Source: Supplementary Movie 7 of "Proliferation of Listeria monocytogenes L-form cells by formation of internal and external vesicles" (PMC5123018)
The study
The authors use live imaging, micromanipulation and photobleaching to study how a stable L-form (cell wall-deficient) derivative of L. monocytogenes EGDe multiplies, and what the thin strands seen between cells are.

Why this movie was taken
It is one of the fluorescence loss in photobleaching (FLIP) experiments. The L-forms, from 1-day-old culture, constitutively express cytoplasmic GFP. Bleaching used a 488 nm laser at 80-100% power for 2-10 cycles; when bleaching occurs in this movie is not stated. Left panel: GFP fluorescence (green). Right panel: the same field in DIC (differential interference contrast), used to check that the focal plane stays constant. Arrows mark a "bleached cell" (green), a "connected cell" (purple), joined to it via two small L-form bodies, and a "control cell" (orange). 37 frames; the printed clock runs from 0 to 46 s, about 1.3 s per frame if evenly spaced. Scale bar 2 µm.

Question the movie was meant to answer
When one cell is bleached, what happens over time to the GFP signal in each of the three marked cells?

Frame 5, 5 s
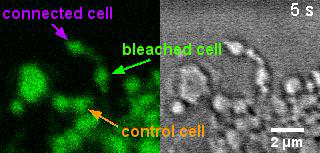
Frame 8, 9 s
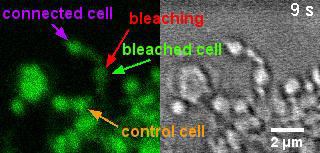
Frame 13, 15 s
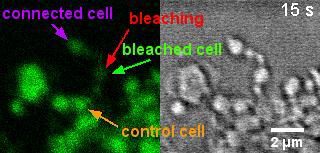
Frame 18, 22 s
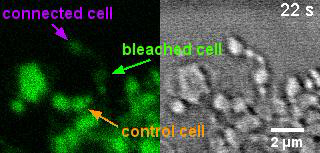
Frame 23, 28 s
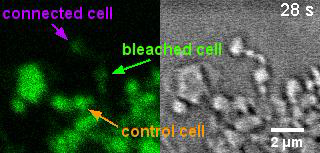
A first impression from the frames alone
Slow draining suggests very narrow necks that still pass protein. The connected cell fades over more than 10 s, while freely diffusing GFP would cross this distance in about a second. As a rough estimate only, a body about 0.8 µm wide, diffusion of about 5 µm²/s and a 15 s drain give a neck of order 10 to 25 nm radius for a length of 0.1 to 0.5 µm. That approaches the size at which membrane tubes are strongly curved and at which large complexes, and perhaps nucleoids, might be held back. Inference: the chain may share proteins while filtering larger contents. DIC cannot resolve necks this thin.

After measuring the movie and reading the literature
Slow protein sharing hints at tight cell junctions
In the one chain filmed, when a wall-less Listeria cell is bleached its linked partner loses fluorescent protein over about 7 seconds, slower than the visible chain should allow if protein moves as in normal Listeria; junctions tens of nanometres wide would explain this, but neither their width nor protein mobility in these cells was measured.

Listeria L-forms lack a cell wall and grow as bodies joined by thin membrane connections. The authors bleached one body to ask whether its neighbour shares cytoplasm. The first reader asked whether the slowness of sharing reveals very narrow necks. The decisive tests, GFP mobility in L-forms, electron microscopy of the necks and a larger cargo, cannot be made from this movie.

The slow loss is real in this one chain. The connected cell falls from 0.90 of its starting signal in frame 8 to 0.43 in frame 17, then stays near the target's own final level. None of five unlinked bodies follows, including a control nearer the target, and the connected cell is dimmer than all five in 28 of 28 frames from frame 10. The authors plot the same traces and note a delay of a few seconds.

The reader's 15 s is not an intrinsic time, because bleaching lasted through frame 17. Taking the target's measured signal as driver gives about 7 s; the published plot, read by eye, gives 6.4 s.

Is that slow? GFP in walled L. monocytogenes diffuses at 4.5-7 µm²/s. A chain as wide as its fluorescence implies would then drain much faster; without hidden constrictions the fit needs about 0.95. A uniformly thin tube does not easily rescue this, since it should hold at most 4% of the cell's GFP per length and the chain shows at least 19%. Against necks, slow diffusion alone fits the connected cell about equally well, and if optics overstate the chain's area two- to three-fold the required value rises to 1.1-2.5. I therefore give necks 55% and slow cytoplasm 25%.

If necks are the cause, the radius is about 26 nm, plausibly 10-64 nm, wider than the reader's 10-25 nm. A brake beside the connected cell is disfavoured: it predicts 0.37-0.44 in the first bead, whose average is 0.58. Two of eight frames are less clear, and a uniformly slow chain predicts 0.58 too. Nearer the target, the red arrow spoils the signal.

Filtering is untested. Haloarchaeal bridges 57-162 nm wide contain probable ribosomes, so necks in the upper range need not exclude them. The authors already suggest chromosomes may not pass, yet show a strand stained for DNA along its length.

A second printed pair also exchanges slowly, about 16 s by eye. What remains new is a rate, a comparison with Listeria GFP mobility and a model-dependent radius, for one chain.

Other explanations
1. Slow GFP diffusion throughout, no special neck (about 25%). For: fits the connected cell as well as necks do, and predicts the first bead (0.58, observed 0.58); allowing for inflated chain width needs only D 1.1-2.5. Against: walled Listeria GFP 4.5-7.
2. Uniformly thin tube instead of discrete necks (about 10%). For: sub-resolution strands occur in these cultures. Against: needs 0.09-0.14 µm diameter at D 4.5-7, and GFP line density is at least about five times too high for that; DIC shows beads with pinches.
3. Pace set only by repeated bleaching (about 5%). Bleaching lasts frames 8-17, so '15 s drain' is not intrinsic. Against: a gap of 0.2-0.3 to the target persists in frames 13-17; tau about 7 s remains after accounting for it.
4. Direct bleaching, focus change or acquisition fading (about 3%). Against: 0 of 5 unlinked bodies follow; DIC outlines persist.
5. GFP dark-state recovery or annotation artefact (about 2%) could shape the target's frame-18 rebound, which coincides with arrow removal; not used.

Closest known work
Nearest: PMC5123018 (source, opened). Same movie; slow exchange plotted; small channels that may exclude chromosomes proposed. Left as new: an exchange rate (k about 0.15 per s), its comparison with Listeria GFP mobility, and a model-dependent radius.
PMC7925416 (opened): GFP D about 4.5-7 µm²/s in walled L. monocytogenes EGD-e; no L-forms or necks.
PMC3211838 (opened): nanotube radius between lipid vesicles derived from diffusive flux; same logic, artificial vesicles, electrochemistry.
PMC7838353 (opened): Haloferax bridges 57-162 nm wide with probable ribosomes; archaea, S-layer, tomography.
PMC3182251 (opened): GFP D 3-14 µm²/s in E. coli; background.
PMC5210496 (opened, passages only): FRAP of exchange between cyanobacterial cells through septal junctions.
PMC3368840 (not opened): Listeria L-form internal vesicles, abstract only.

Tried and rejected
Pinpointing the limiting neck: a target-side neck fitted the chain best (rms 0.11; three equal 0.16; none 0.17; others 0.21-0.26), but arrow noise lies in those measurements, so only the first-bead result is kept. Even that is mixed: 2 of 8 frames fall below 0.85 of the connected cell, and frames 15-17 (0.39-0.44) alone do not separate the models well. Post-bleach rebound as a second rate: coincides with arrow removal and is unconstrained from frame 18 (0.5±0.5 per s). Small body below the target as a stray-bleach control: it moves and overlaps target glow. Uniform thin tube: disfavoured by GFP line density. Repeated frames: none.

